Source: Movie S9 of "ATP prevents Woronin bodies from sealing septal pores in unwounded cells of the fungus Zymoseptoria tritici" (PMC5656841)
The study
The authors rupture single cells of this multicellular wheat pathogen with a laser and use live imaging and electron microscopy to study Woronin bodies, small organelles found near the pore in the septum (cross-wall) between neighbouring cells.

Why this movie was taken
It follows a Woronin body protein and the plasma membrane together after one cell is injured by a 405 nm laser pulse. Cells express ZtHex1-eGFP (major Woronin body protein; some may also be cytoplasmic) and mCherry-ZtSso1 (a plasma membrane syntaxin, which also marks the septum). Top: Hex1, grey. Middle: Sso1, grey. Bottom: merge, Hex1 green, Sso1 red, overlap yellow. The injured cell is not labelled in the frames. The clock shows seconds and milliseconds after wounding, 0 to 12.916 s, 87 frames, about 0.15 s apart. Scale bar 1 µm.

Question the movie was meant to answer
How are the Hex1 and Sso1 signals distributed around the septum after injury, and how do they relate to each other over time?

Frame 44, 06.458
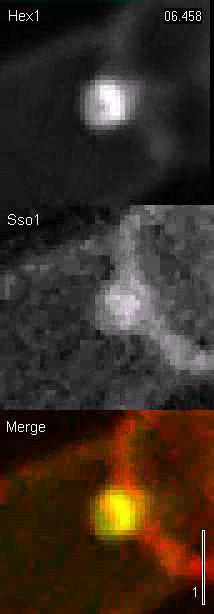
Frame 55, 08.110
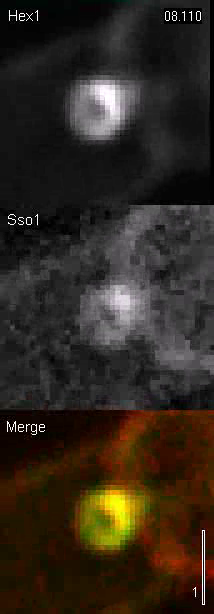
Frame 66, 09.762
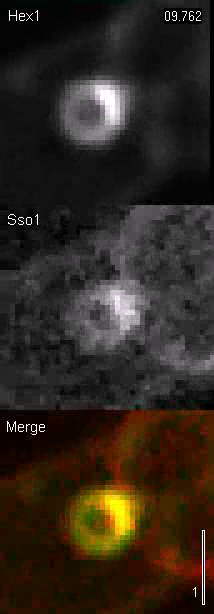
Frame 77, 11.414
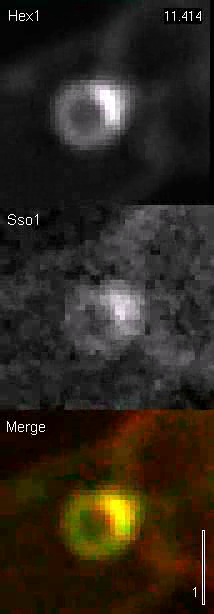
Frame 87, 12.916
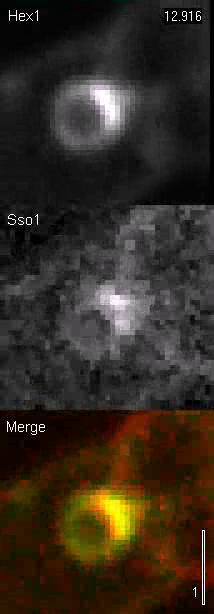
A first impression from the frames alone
Hex1 outlines a growing closed shell, which a few rigid Woronin bodies would not easily do. Seen: the compact Hex1 focus becomes a closed, uneven ring that widens to just over 1 µm, with one edge held at the septum and the other advancing into the Hex1-rich cell. The notes and authors treat the pocket as plasma membrane derived, but that does not explain why a Woronin body core protein follows nearly the whole rim. Known: Hex1 self-assembles into a dense core, and bodies here are about 130 nm. Inference: the rim may carry unassembled Hex1 bound to membrane, Hex1 released from a body, many bodies spread out, or the membrane of a swollen Woronin body or peroxisome. The last option would make the pocket partly organelle derived.

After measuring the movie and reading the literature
A Woronin body protein coats the wound balloon
After a neighbouring fungal cell is burst, a bubble sometimes swells from the plugged pore into the dead cell with its whole edge glowing with a Woronin body protein; the authors already described this, and these movies do not settle whether the glow is loose tagged protein on the membrane or stretched organelle.

The cause of the Hex1 rim is untested: no organelle membrane marker, rim FRAP, untagged control or unsaturated raw data is available. What is seen is firm. When one cell bursts, its cytosol drains, the septum bows into it, and in 3 of 13 Hex1-labelled ruptures viewed a Hex1 ring bulges from the pore into the dead cell. The hole is clear in 2 of these 3 and weak in S8 #2. In the main movie the far rim is unsaturated and above hole and injured cytosol (96, 70, 18), with an outer diameter near 1 µm. The observation is confirmed.

The reader is right that a few rigid 130 nm bodies would not easily make a smooth rim. But the paper does not ignore the Hex1 lining. Its abstract and Results describe it and attribute it, as likely but unproven, to a cytoplasmic pool; its Fig. 2j legend proposes stretching of the organelle's membrane; Fig. 2i shows this very event; and Fig. 1d shows a small membrane loop below a plugged pore.

I prefer the cytoplasmic-pool account, at about 50%. Faint Hex1 lines remain on membranes after cytosol loss in all three ballooning ruptures, and the rim stays well below the septal crescent where a ring is clear. The C-terminal eGFP and constitutive promoter probably enlarge the pool, an inference supported by a similar fusion that coats the whole septum in Verticillium.

Several measurements go against it. The rim exceeds side-wall level in 3 of 3 balloons, about fivefold in the main movie. There the intact cell is Hex1-poor (27), yet rim and hole are far brighter. The hole is darker than intact cytosol in only 1 of 3, so I withdrew that argument. In S8 #4 the rim is not diluted as a fixed pool would be. Swollen organelle membrane (about 28%) and Hex1 released from a plugging body (about 15%) remain open.

One caution concerns the plasma membrane label. In the single two-colour balloon, red nearly copies green (r 0.95-0.97) while mCherry at the septum fades, with both channels recorded together. Rough gain estimates disfavour leakage as the whole signal, but clipping and per-frame scaling leave partial leakage untested. Raw data, or the Hex1-eGFP-only strain viewed in red, would decide.

Overall: real, seen in one other movie, already reported, cause still open. Low interest.

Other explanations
Swollen Woronin body or peroxisome membrane contributing, about 28% (raised). For: rim brighter than other membrane in 3 of 3, Fig. 2j image and legend, Hex1 around the rim. Against: red Sso1 signal on the one balloon imaged in two colours, if genuine; no organelle membrane marker. I cannot use a dark hole as evidence: the hole is dimmer than intact cytosol in only 1 of 3 (S8 #4), and brighter in 2 of 3; rim blur and thickness confound it.
Hex1 released from a plugging body and spread on membrane, about 15%. For: local bright source and strong rim. Against: the crescent persists; saturation prevents a mass balance.
Many rigid bodies round the balloon, 3%. Against: smooth rim, and EM counts 3.4 bodies of about 130 nm per septum side.
Optical or display artefact, 4%. Against: unsaturated far rim, smooth growth, second clear case.
Caution on Sso1 (1 of 1 two-colour balloon): red balloon is nearly a linear copy of green (r 0.95-0.97, slope 0.72-0.78) while mCherry septum excess falls 148 to 50; channels were captured simultaneously. Pure GFP leakage is disfavoured: red focus excess rises 33 to 132 (frames 25-55), red noise stays about 7-11, intact green falls only 49 to 30. But green clips, so partial leakage is untested. S6 and the S9-listed file did not settle it.

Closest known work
Nearest: PMC5656841 (source, opened): same event, the Hex1 lining, and both candidate origins. What is left as new is only measurement: rim above ordinary membrane level in 3 of 3 balloons, and the near-copy of green in red in 1 of 1.
PMC7762394 (opened): C-terminal Hex1-sGFP, expected to lose its peroxisome signal, along the whole septum; no balloon in the passages read.
PMC5745230 (opened, searched passages): review from the same group on pore sealing; no balloon in those passages.
PMC10023807 (opened, searched passages): says plugging may require plasma membrane resealing; no Hex1-lined balloon in those passages.
PMC7559983, PMC2690989, PMC5345055, PMC9882315, PMC7318627: search results only, not opened.

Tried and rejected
My first report said the hole is darker than intact cytosol; checking all three balloons showed this in 1 of 3, so I withdrew it as evidence. I also withdrew the claim that the rim is close to side-wall level: it is clearly above it in 3 of 3. 'Fades as it grows' rests on S8 #4 for a usable internal standard; the main movie is rescaled per frame. First circle fit fell onto the crescent, discarded. Hex1 mass balance unusable through clipping. Leakage control in S6 and the S9-listed file inconclusive. S3 shows no balloon, but only 3 cells. The automatic S8 #2 trace also reported shallow 'holes' at 0.8 and 2.6 s, before any balloon, so its 3-12% dips are weak on their own; the picture in a check supports them.

